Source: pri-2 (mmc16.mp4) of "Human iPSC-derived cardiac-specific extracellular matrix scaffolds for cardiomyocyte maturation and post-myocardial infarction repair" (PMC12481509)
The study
The authors grow sheets of human fibroblasts on micro-grooved PDMS, remove the cells to leave extracellular matrix (ECM) scaffolds, and seed cardiomyocytes made from human induced pluripotent stem cells (hiPSC-CMs, line DF19-9-11T.H) on them. ECM from hiPSC-derived cardiac fibroblasts, adult primary ventricular cardiac fibroblasts (Pri-CF) and dermal fibroblasts is compared with collagen-I-coated cover glass.

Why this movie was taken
It appears to be the second of three videos of hiPSC-CMs on Pri-CF-ECM, after 7 days of culture. Such videos were used for image-correlation tracking of cell-layer deformation. Single panel; it looks like transmitted light without a fluorescent marker, although the methods say "confocal video". Overall brightness differs between the first and last frames. No labels, clock or scale bar; frame interval not given, and many frames are repeats. The methods give a 704 x 532 µm field for analysed images, which may not apply to this file. Direction of the grooves in the frame is not stated.

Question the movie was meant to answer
Do the cells on this scaffold move, and if so where, how much, in what direction and how regularly?

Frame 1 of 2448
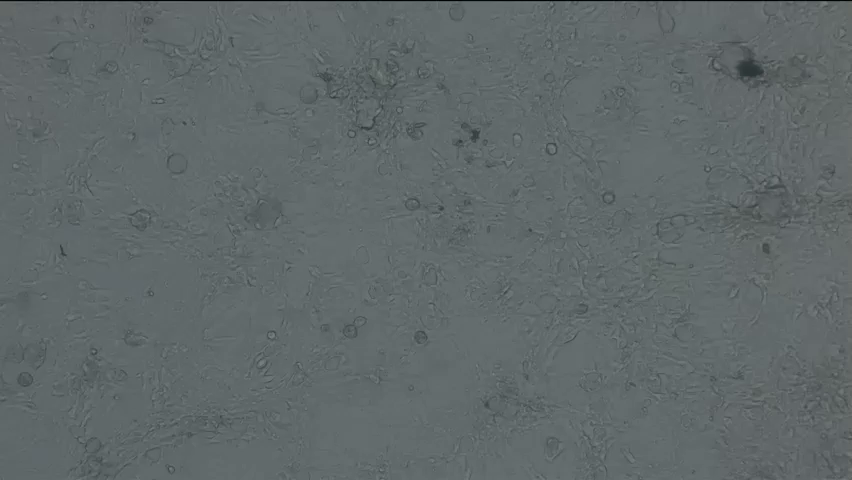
The cardiomyocytes here, derived from human induced pluripotent stem cells, have had a week to attach to a decellularised matrix laid down by adult ventricular fibroblasts. Cardiomyocytes of this type typically fire spontaneously: membrane depolarisation lets calcium in, the sarcoplasmic reticulum releases more, and sarcomeres shorten until calcium is pumped away. Gap junctions can spread that excitation between touching cells, while integrin adhesions pass the force into the matrix. Each beat should therefore tug the layer and let it recoil, and the experiment asks where, how far, along which axis and how regularly that happens.

At this moment thin, elongated cells or matrix strands form textured tracts and converge on several denser aggregates. The areas between look smoother, but this first image is soft from compression, so they may hold fine cells or fibres that cannot yet be seen. Fine streaks flank one large aggregate along a shared axis, perhaps reflecting matrix alignment or sustained tension, although the groove direction is unknown. Scattered round, sharply outlined bodies are probably poorly attached or dying cells; the very dark clump may be dead material. Without a marker, cardiomyocytes cannot be separated confidently from residual matrix, and a single frame cannot show whether anything is contracting or relaxed. The aggregates and their connecting strands are the likeliest places for coordinated pulling.

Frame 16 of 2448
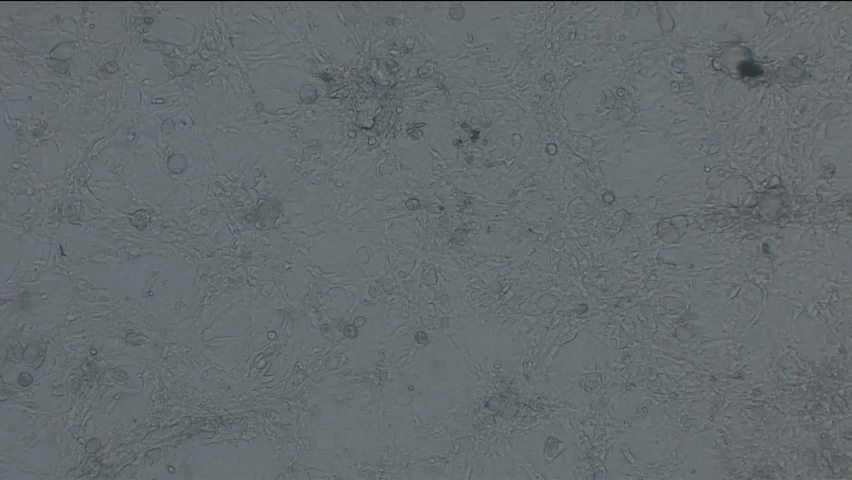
The layer seems to be settling out of a beat that was already under way when the recording began. The dense fibrous tract below the stellate cell eases back by about half the length of a full beat's pull, and the stellate cell and the granular aggregate beside it slide back the other way. Different parts recoil in different directions, so this is not stage movement. It is what elastic recoil of cells and matrix should look like as calcium returns to the sarcoplasmic reticulum and crossbridges let go. The shifts are far smaller than a cell, and the softness of the opening frame makes their size uncertain.

As image compression eases, many of the seemingly smooth gaps prove to hold faint, thin, elongated cells or matrix fibres, including around the stellate cell and the large round body near it. That detail sharpens in place, so it is not spreading or growth. A more continuous layer gives contractile force more routes between aggregates, although coupling between cells is not measured directly here.

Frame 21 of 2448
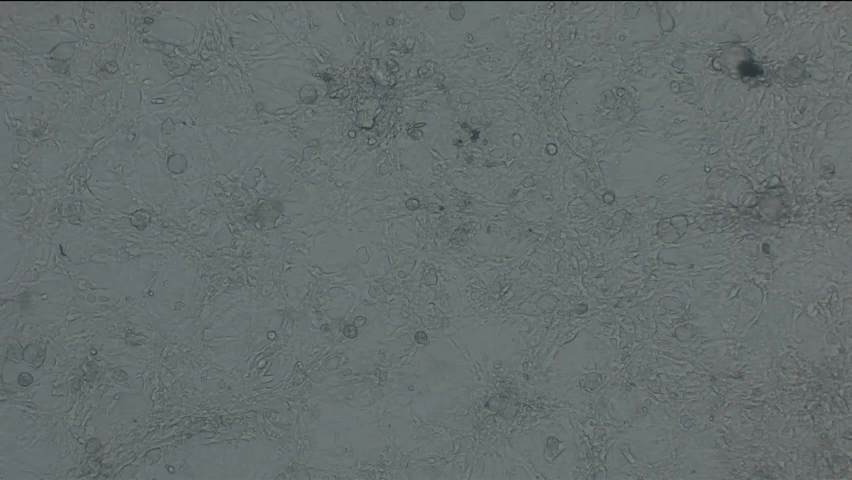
The layer stays mechanically quiet. The stellate cell, the large round body near it and the elongated cells or matrix fibres between them hold the same positions and spacing, and the larger aggregates elsewhere do not shift either. A contracting cardiomyocyte well attached to the matrix should pull its neighbours inward and then let them recoil, and neither phase appears here. The slight further sharpening of the fine fibres happens in place, so it comes from image compression rather than from cells spreading or shortening.

Five more frames, some probably repeats, may cover only a fraction of the pause between beats, so this still does not separate resting cardiomyocytes from quiescent ones. It does give a steady baseline: even the loosely attached round cells are not drifting, so a later coordinated displacement of the strands would more likely reflect contraction than flow or stage movement.

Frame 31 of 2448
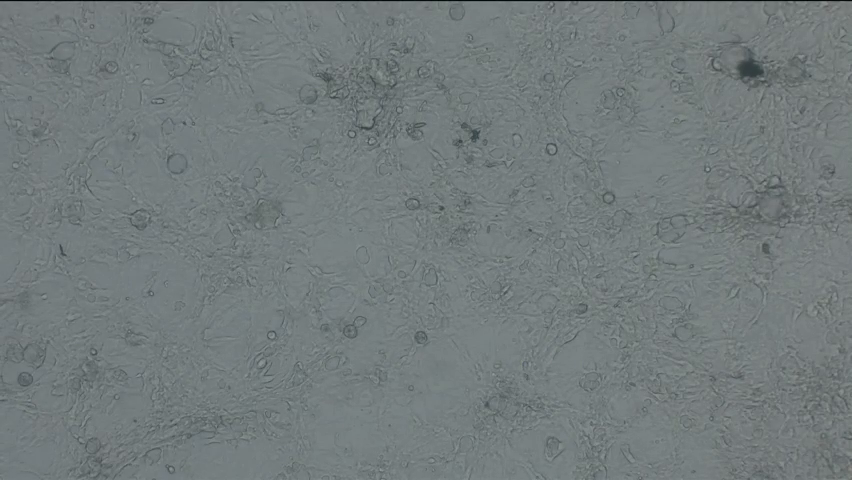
The layer as a whole shows no beat. The round cells, the stellate cell, the dark clump and the main aggregates keep their spacing, with no inward pull or recoil shared across the field. The field brightens evenly without displacement, so this is a change in illumination or exposure rather than a cell response.

One small group does act by itself. Beside the streaked right-hand aggregate, the lobed cell or cell pair narrows slightly by the last frame and shifts away from the aggregate, and its outer and internal walls thicken and bend, while cells directly around it stay put. A brightness or compression change would not pick out one cell group, so the deformation is probably real. A cardiomyocyte firing out of step with its neighbours could do this, with its force absorbed within about its own length. A passive shape change in a loosely held cell is also possible, and without a calcium or voltage reporter the two cannot be told apart.

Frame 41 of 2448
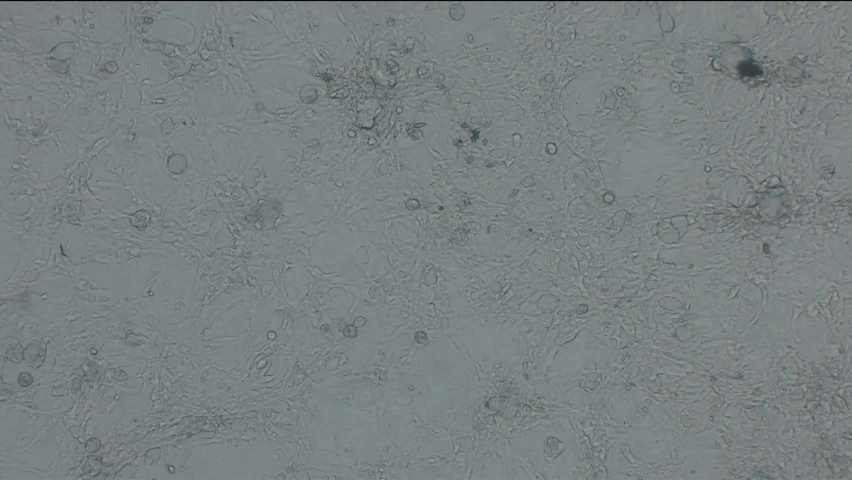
The cardiomyocyte layer beats. The dense fibrous tract below the stellate cell is pulled bodily toward that cell, mostly across its own long axis, by about a thirtieth of the length of the lobed group. The stellate cell and the granular aggregate next to it shift the opposite way, toward the tract, and a patch of spindle-shaped cells below the oblique strand slides a shorter distance. The motion is under way by about frame 36 and still held at the end. Because separate regions move at once and in different directions, the motion fits cells pulling on a shared matrix and not stage movement or a focus change. Near-simultaneous shortening across the field suggests excitation that has spread through coupled cells, although no reporter shows it.

The lobed group beside the right-hand aggregate has widened again and is drawn toward that aggregate. Its earlier narrowing came just before this beat, with the rest of the layer still at rest, so it was a separate event. Whether the lobed cells now shorten or are stretched by neighbours cannot be seen, but a slight widening in both directions fits being stretched.

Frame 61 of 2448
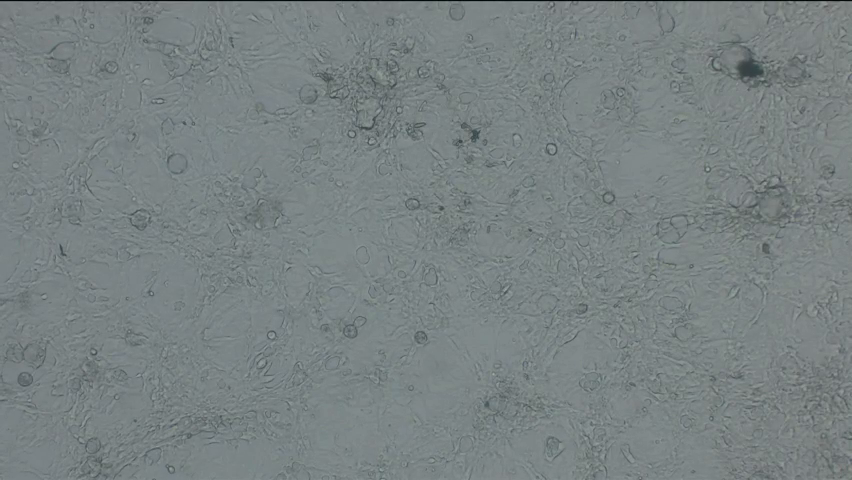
The cardiomyocyte layer relaxes from the beat and comes to rest. The fibrous tract below the stellate cell returns most of the way by about frame 46, and the stellate cell, the granular aggregate and the lobed group slide back with it. A slower tail follows over the next fifteen frames. The quick release, then a creep, is what calcium reuptake and crossbridge detachment followed by viscoelastic recoil of cells and matrix would give, although other slow steps in relaxation could add to it.

The layer returns almost to its earlier layout, so the matrix stores and gives back the pull and is not visibly rearranged by it. In other cultures, single cardiomyocytes of this type beat spontaneously about once every one to five seconds (PMC3984432). The frame interval is unknown, so the length of this beat cannot be put in seconds.

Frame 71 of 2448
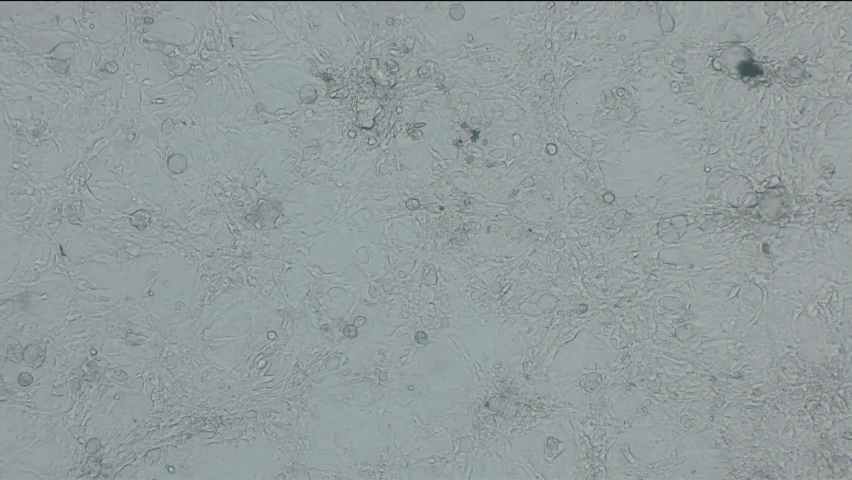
The cardiomyocyte layer is in diastole while one small group twitches alone. The stellate cell, the paired round cells near the left edge and the fibrous tract below them keep their spacing, apart from a last trace of recoil in the tract. Beside the streaked right-hand aggregate, the lobed group narrows near frame 66, its walls thickening and bending, and has largely filled out again by the end. With the rest of the layer still, its neighbours cannot have pulled it along in a shared beat.

This is the second such event, again late in the rest before a beat would be expected. A cardiomyocyte poorly coupled to the layer could fire on its own in this way; spontaneous calcium release from the sarcoplasmic reticulum inside one cell could do the same. Neither is reported by any signal here. The whole-field brightening is an illumination or exposure change and says nothing about excitation.

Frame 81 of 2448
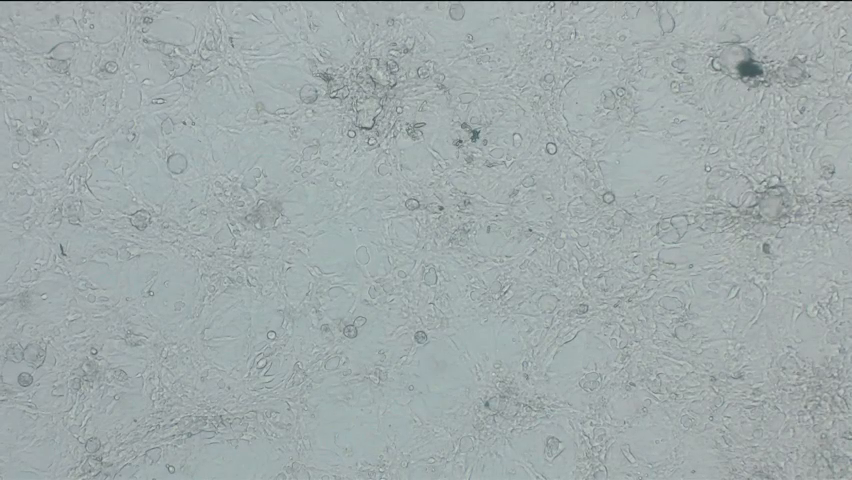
The cardiomyocyte layer beats a second time. The fibrous tract is pulled toward the stellate cell over the same distance and direction as before, the stellate cell and the granular aggregate next to it shift toward the tract, and the lobed group is drawn toward the right-hand aggregate. The beat appears by about frame 76, forty frames after the last one, and is still held at the end. The field's brightening happens alongside but moves nothing.

Repeating the same map of displacement suggests that the same cells shorten each time and pull through the same adhesions. A shared rhythm across distant patches points to one excitation reaching most of the layer, from a common pacemaker region or from cells that entrain one another. Separate clusters firing independently would drift out of step. The shifts are well below a cell's width, which is why the layer looks still unless frames from rest and contraction are compared closely.

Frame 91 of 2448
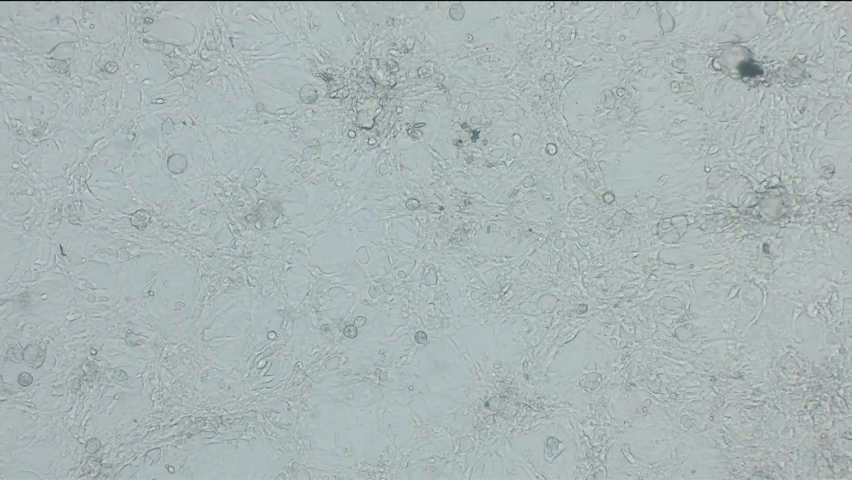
The cardiomyocyte layer holds its contraction briefly and then relaxes. The fibrous tract still sits in its pulled position near frame 86 and has returned by the end, and the stellate cell, the granular aggregate and the lobed group recoil with it. In the sparsely covered middle of the culture, the granular round cells move much less, so little force reaches this thinner region or few contractile cells lie there.

The small body budding from or touching one of the round cells neither swells nor retracts, so there is no sign of active blebbing in that possibly dying cell. The raised part of the beat lasts about ten to fifteen frames of a forty-frame cycle, leaving most of the cycle for calcium clearance and rest. Repeated frames in the file make that share approximate.

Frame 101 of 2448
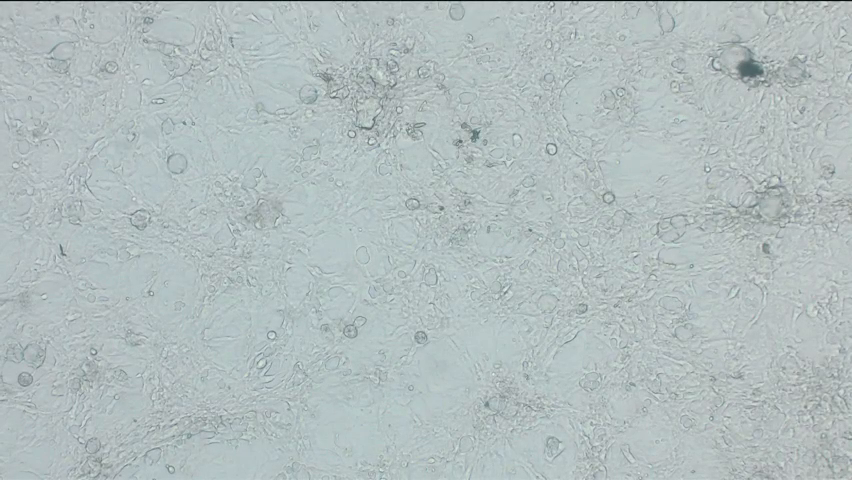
The cardiomyocyte layer rests between beats. Between the stellate cell and the dense fibrous tract below it, the small round cell, the neighbouring spindle-shaped cells and the thin strands bordering the open areas keep their spacing, with only the last creep of recoil in the tract. The brightening across the whole field is again a change in illumination or exposure.

The lobed group beside the right-hand aggregate narrows once more at the end, alone, about twenty-five frames after the layer's last beat began. Events at frames 31, 66 and now 101 are roughly a layer cycle apart but do not coincide with a shared contraction. This fits a cell or small cluster that is mechanically attached to the layer yet fires on its own timing. The shared rest of the remaining cells fits calcium being cleared and few crossbridges pulling; steady resting tension in the strands would be invisible without movement.

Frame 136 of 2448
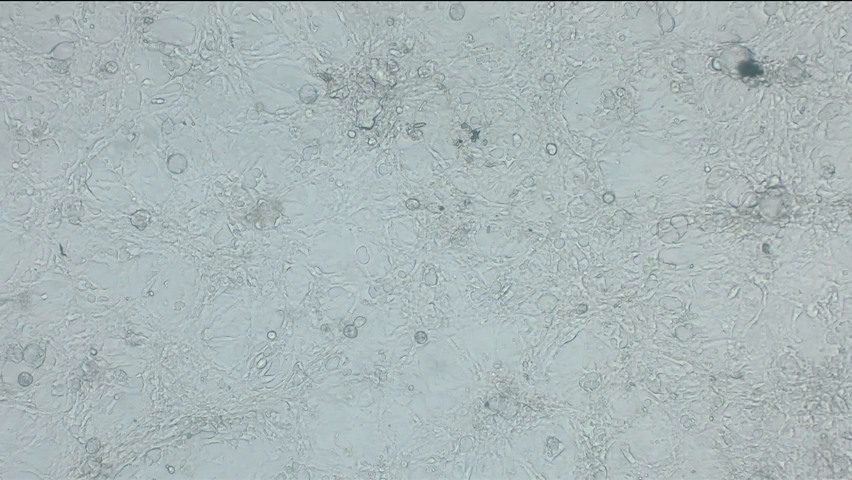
The cardiomyocyte layer goes through one complete beat and recoil. The contraction appears by about frame 121, some 45 frames after the previous one, and the layer is back near rest by frame 131. The fibrous tract is pulled toward the stellate cell as before. At frame 121 a curved fibre or thin cell below the right-hand aggregate is also drawn toward the middle of the culture, and the round cell on the oblique strand is carried a little toward the aggregate. Both return. The field dims during this stretch without causing displacement, which fits a drifting exposure or lamp.

Frames late in the earlier beats showed the stellate cell moving strongly and the curved fibre little; this one, near the onset, shows the reverse. Patches therefore probably reach their peak at slightly different moments within each beat. Regional differences in activation or in shortening speed could do that, as could late-contracting cells stretching early ones.

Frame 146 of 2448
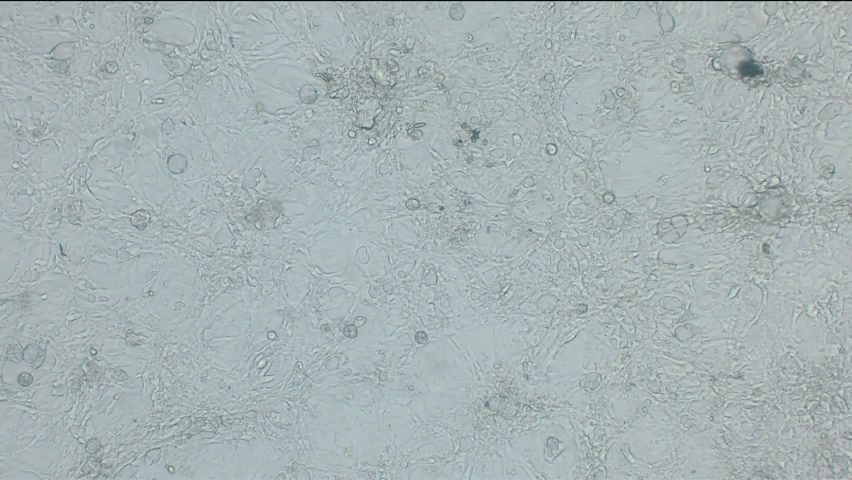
The cardiomyocyte layer rests between beats over these ten frames. Next to the stellate cell, the compact granular aggregate keeps its ragged outline, and the points where its edge meets the surrounding fibres neither draw inward nor spring back. The stellate cell, the large round body above it and the thin strands between them also hold their spacing.

This aggregate shifted with the layer in the earlier beats, so its stillness now marks diastole and not a lack of force nearby. If it contains cardiomyocytes, which cannot be confirmed without a marker, its edge is where integrin adhesions would pass shortening into the matrix. With calcium probably back in the sarcoplasmic reticulum and few crossbridges attached, only a very slight residual creep of the tract remains.

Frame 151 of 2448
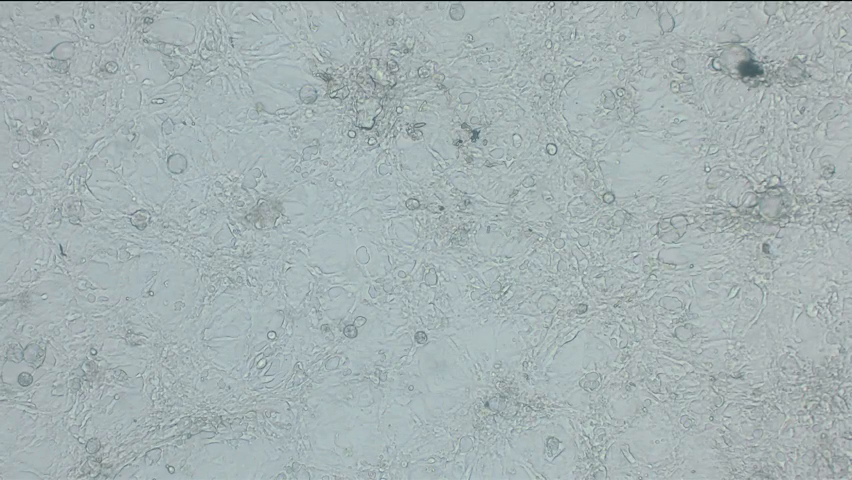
The cardiomyocyte layer stays in diastole over these five frames. Between the right-hand aggregate and the middle of the culture, the lobed cells, the two sharply outlined round cells along the oblique strand and the spindle-shaped cells bordering the open area below keep their spacing. The fine fibres linking the lobed cells to the aggregate neither tighten nor slacken, so no shortening is being passed along them.

The round cell on the strand is a useful marker because it was carried a short way with the last beat and then returned. Its stillness here means the strand is at rest. The last beat began about thirty frames ago and earlier beats came 40 to 45 frames apart, so this pause is still an ordinary one.

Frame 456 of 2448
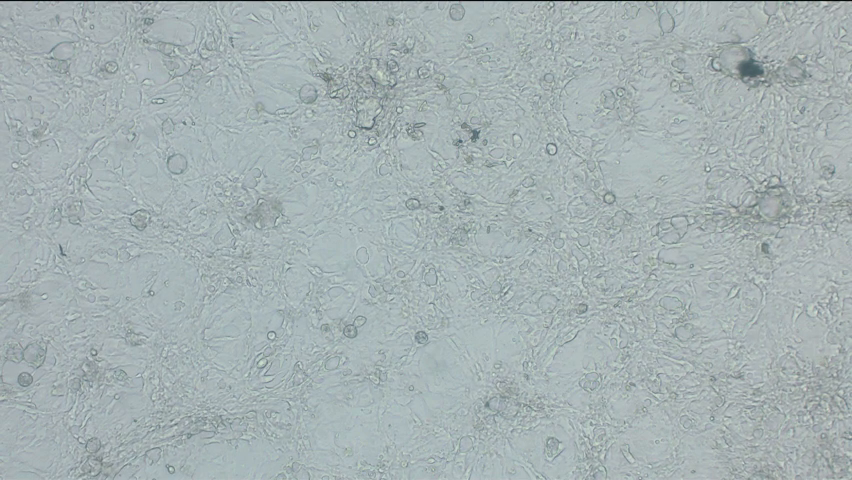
The cardiomyocyte layer beats steadily through this longer interval: seven complete contractions, and an eighth starting at its last frame. They come about 42 frames apart, nearly all 40 to 45. Each time the fibrous tract is drawn toward the stellate cell and released, smaller shifts appear across the field, and the layer returns to the same layout. At the last frame the tract, the curved fibre and the round cell on the oblique strand are already moving while the stellate cell has barely begun, which supports slightly staggered shortening within one beat.

The lobed group beside the right-hand aggregate also narrows by itself in several of the pauses. Stable resting positions between beats argue against migration, creeping contracture or matrix being pulled permanently out of place. The matrix behaves elastically: adhesions hold through repeated loading and the pull is given back each cycle.

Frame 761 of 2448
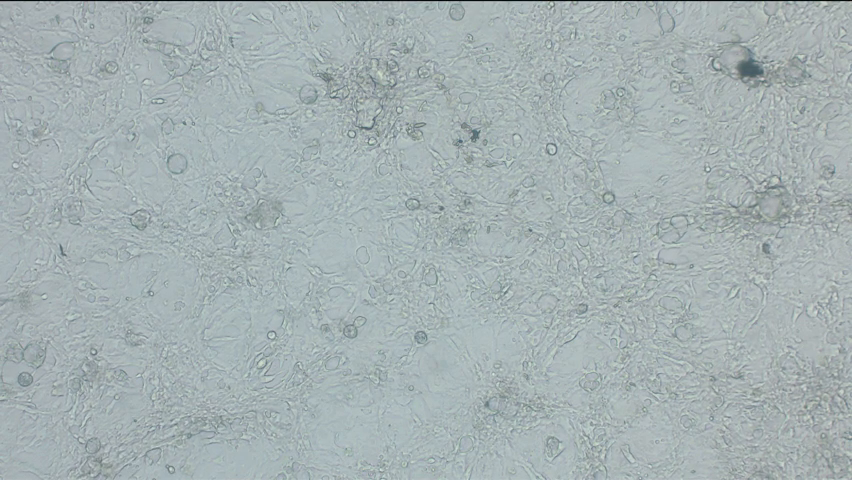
The cardiomyocyte layer keeps its rhythm. The beat under way at the start finishes, seven more follow about 41 frames apart, and the layer is at rest again by the end. Below the streaked right-hand aggregate, the long curved fibre or thin cell is drawn toward the middle of the culture at each onset and springs back to the same bend. The small dark body and the bright angular cell near it return to the same spacing. The tract's pull keeps almost the same size each time, so there is no sign of fatigue or strengthening.

Such even spacing suggests a stable pacemaker driving the layer, either one leading region or many coupled cells. The lobed group again narrows alone in at least two of the pauses, so it is not simply following that drive. The unchanged resting layout extends the evidence against migration or creeping contracture.

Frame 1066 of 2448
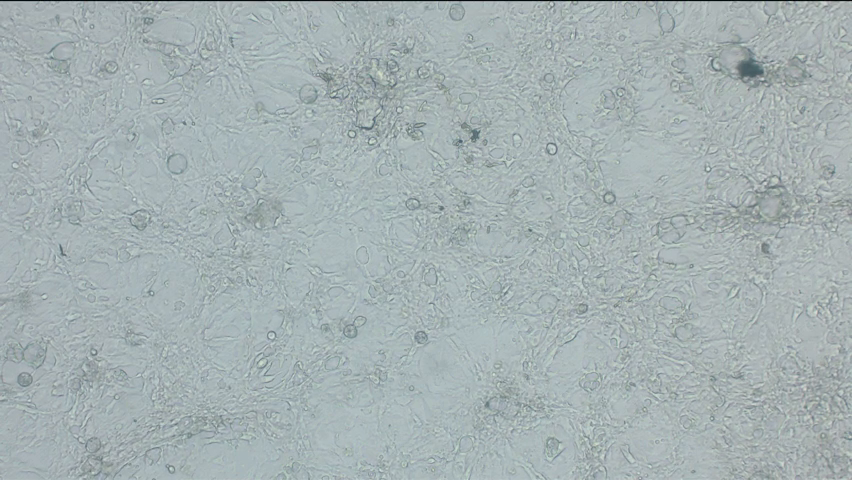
The cardiomyocyte layer completes seven more beats and has just begun another at the last frame. Most are 40 to 45 frames apart. One pair, near frames 826 and 856, is only about 30 frames apart, and the first of the pair shows a smaller pull. An early beat could do this, because a shorter rest leaves less time to reload calcium stores, but here the smaller beat comes before the short gap. Dropped frames are therefore at least as likely as an arrhythmia.

At the final frame the fibrous tract, the curved fibre and the round cell on the oblique strand are displaced together, while the lobed group has moved only slightly. The strands between the lobed cells and the dense patch return to the same angle and length in each pause, so they carry the pull elastically. The lobed group narrows by itself in several pauses, still without disturbing its neighbours.

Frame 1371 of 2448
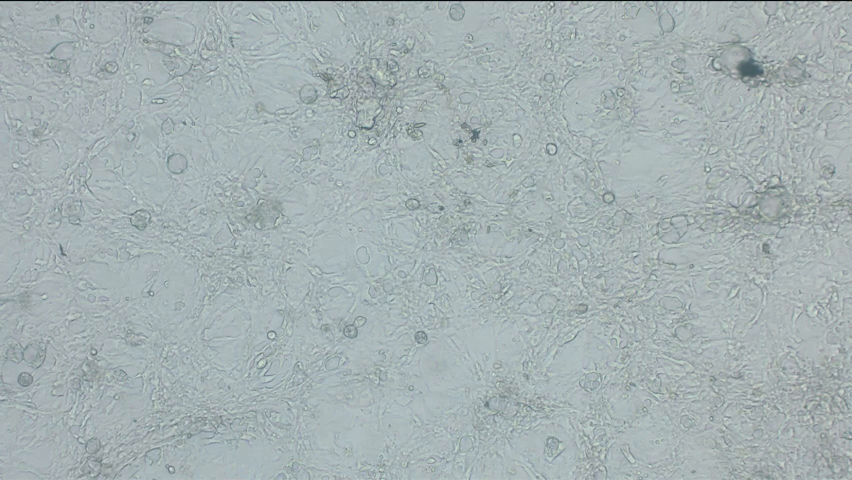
The cardiomyocyte layer finishes the beat under way and makes seven more, evenly spaced about 41 frames apart, ending relaxed. The fibrous tract near the stellate cell moves most, by about a thirtieth of the lobed group's length, and much of the rest of the field moves several times less. Above the oblique strand, the boundary of the sparsely covered area keeps its arc between beats. Immature cardiomyocytes pulling on a well-anchored matrix would give such small shifts, and so would opposing pulls from neighbours that contract together.

The lobed cells vary for two reasons. During each beat they are drawn toward the streaked aggregate and widen by about one percent, probably stretched by their neighbours. In some pauses, clearly around frames 1216 and 1346, they narrow by themselves and slide the other way. The second pattern suggests that they fire out of step with the layer.

